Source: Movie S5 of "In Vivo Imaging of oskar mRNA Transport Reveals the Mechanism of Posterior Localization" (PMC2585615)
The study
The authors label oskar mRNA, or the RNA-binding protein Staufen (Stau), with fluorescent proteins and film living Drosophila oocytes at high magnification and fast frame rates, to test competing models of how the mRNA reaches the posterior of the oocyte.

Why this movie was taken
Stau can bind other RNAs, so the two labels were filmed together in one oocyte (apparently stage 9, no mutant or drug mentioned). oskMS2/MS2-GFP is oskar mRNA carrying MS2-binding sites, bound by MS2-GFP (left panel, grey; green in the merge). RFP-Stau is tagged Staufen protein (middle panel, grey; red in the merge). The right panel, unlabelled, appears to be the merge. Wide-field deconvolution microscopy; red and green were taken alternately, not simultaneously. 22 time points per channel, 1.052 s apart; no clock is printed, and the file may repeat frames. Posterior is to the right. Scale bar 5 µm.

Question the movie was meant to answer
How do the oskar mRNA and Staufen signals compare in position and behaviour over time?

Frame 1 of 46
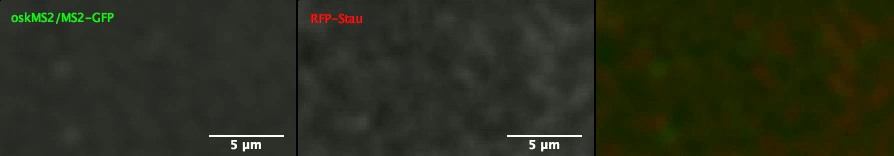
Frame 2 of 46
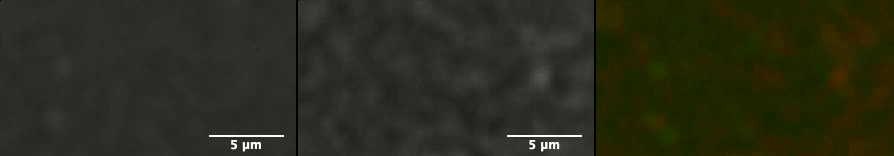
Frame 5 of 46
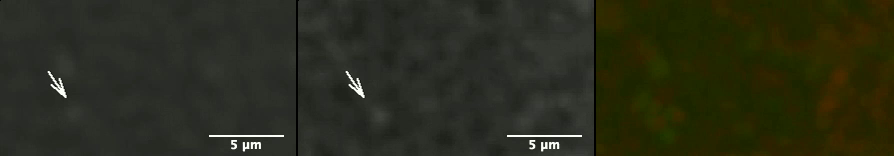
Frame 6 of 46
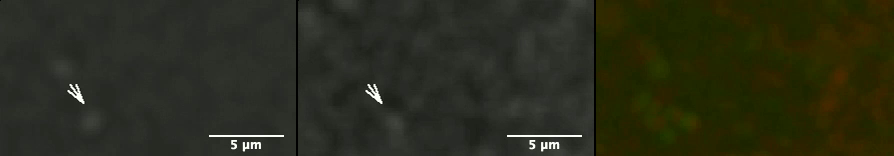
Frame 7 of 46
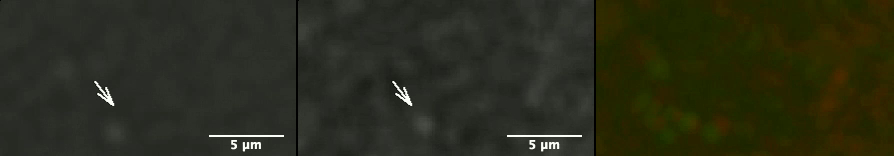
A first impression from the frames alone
The oskar-to-Staufen offset turns with the direction of travel and shrinks at some stops. Seen: Staufen lies on the anterior side of oskar before the anterior step (frame 1), on the posterior side during the posterior run (frames 5-8) and ahead sideways during the lateral leg (frames 15-17). The labels come close at frames 16 and 18. Inference: a fixed registration error between channels would point one way throughout, so an offset that turns with velocity fits one particle exposed first in one channel and then in the other. It would also let the two channels be interleaved to sample the path about twice as finely. This fits less well at frames 9-11, where a sideways gap persists during a near-pause, and in frames where Staufen is lost in the haze.

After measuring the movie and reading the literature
Colour gap comes from alternating camera exposures
In the one particle that could be measured, the red Staufen spot sits ahead of the green oskar RNA spot much as expected if each red picture was taken about half a second later, which the paper's own movie legend already gives as the reason.

First, the limits. This is one particle in one movie. The file plays the same pass twice, a second oskar particle has too little Staufen signal to show any delay (its curve is flat, nominally best at -0.5), and the two other movies opened carry one label. Simultaneous imaging and beads, the decisive controls, cannot be had from this file.

Oskar RNPs move in runs and pauses, at up to about 1.8 um between frames here. Any delay between colours must then separate two labels on one particle, and the gap must point where the particle goes next. It does: red Staufen lies ahead along the next green step in 14 of 15 fitted frames, and in 11 of 11 with steps above 0.5 um. The gap scales with the next step (0.48 interval, R2 0.68) and hardly with the previous one (R2 0.13). Averaging the red channel along the time-shifted green track, with no spot picking, peaks at +0.5 interval (0.4-0.6), 3.34 against a 99th-percentile null of 1.27. The peak survives in frames without drawn arrows. Red thus behaves as if taken about half a second after green.

Some measurements are weaker. Frames 2-4 alone do not pass the null. Frames 16-22 barely distinguish the delays, because the particle hardly moves. Frame by frame, +0.5 beats zero in 17 of 20. A constant Staufen lead of 0.48 um fits only moderately worse than a delay (rms 0.382 against 0.332 um), so the pixels alone do not exclude it.

The reader's exception, a sideways gap in the near-pause of frames 9-11, is partly a fixed red-up shift of about 0.3 um. With the particle removed, the background shows (-2,-4) px in frames 16-23 and (-1,-5) in frames 1-4, but (+2,-5) in frames 5-15, with wide single-frame scatter. The upward part is solid, the sideways part is not, and calling it misregistration is an inference.

What settles the cause is the source. The Movie S5 legend says the signals do not fully coincide because the channels were imaged sequentially while the particle moved, and Figure 1G' plots the alternating spots. The Methods give no delay. The general problem is in print too (PMC3984138).

So the first reader was right, and the finding is already explained. Only the rough numbers are added. Interleaving the colours should sample the path about twice as finely, useful but ordinary.

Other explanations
1) Fixed registration error alone: contributes about 0.3 um, but cannot turn with direction; best free shift at zero delay 2.32 against 3.34. As sole cause about 1%.
2) Staufen physically ahead by a constant length: a constant lead of 0.48 um along the next step fits only moderately worse than a delay (rms 0.382 v 0.332 um, 15 spots; 0.282 v 0.238, 10 clear spots). The pixels alone do not exclude it; it would need a lead that anticipates turns and adds to a sequential delay the authors report. About 3%.
3) Two particles following one another: would need a nearly constant half-interval time lead; not excluded in principle; about 2%. Chance red spots: displaced tracks give null p99 1.27 against 3.34; rejected.
4) Arrow or display artefact: arrow-free frames also peak at +0.5, and merge and single panels agree within 1 px. Rejected.

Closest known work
Nearest: PMC2585615 (source; opened): same movie, same cause in words and Fig 1G'. Left as new: only the values, about 0.5 interval and about 0.3 um, from one particle.
PMC3984138 (opened, passages): non-simultaneous two-channel imaging of moving vesicles and channel shift as a general problem, with simulated and real delay tests; same principle, different objects and method.
PMC2705681 (opened, passages): oskar molecular beacons with Staufen-GFP; separate particles early, stable association near the posterior; does not address this offset in the passages read.
PMC10202831 (abstract only): Staufen recruitment to oskar RNPs; not about imaging delay.

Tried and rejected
Second oskar particle as replicate or registration mark: flat in delay, nominal best -0.5, uninformative. Cross-correlation with arrows included gave (0,-3); the arrow-masked version still included the particle, so it was rerun with the particle removed. Zero, negative and previous-step delay rejected. Constant lead worse but not excluded. A separate delay per leg is not claimed: ratios 0.35-0.52 for frames 1-12 and 0.78 for 15-18, on few and weak spots, without fixed-shift correction.

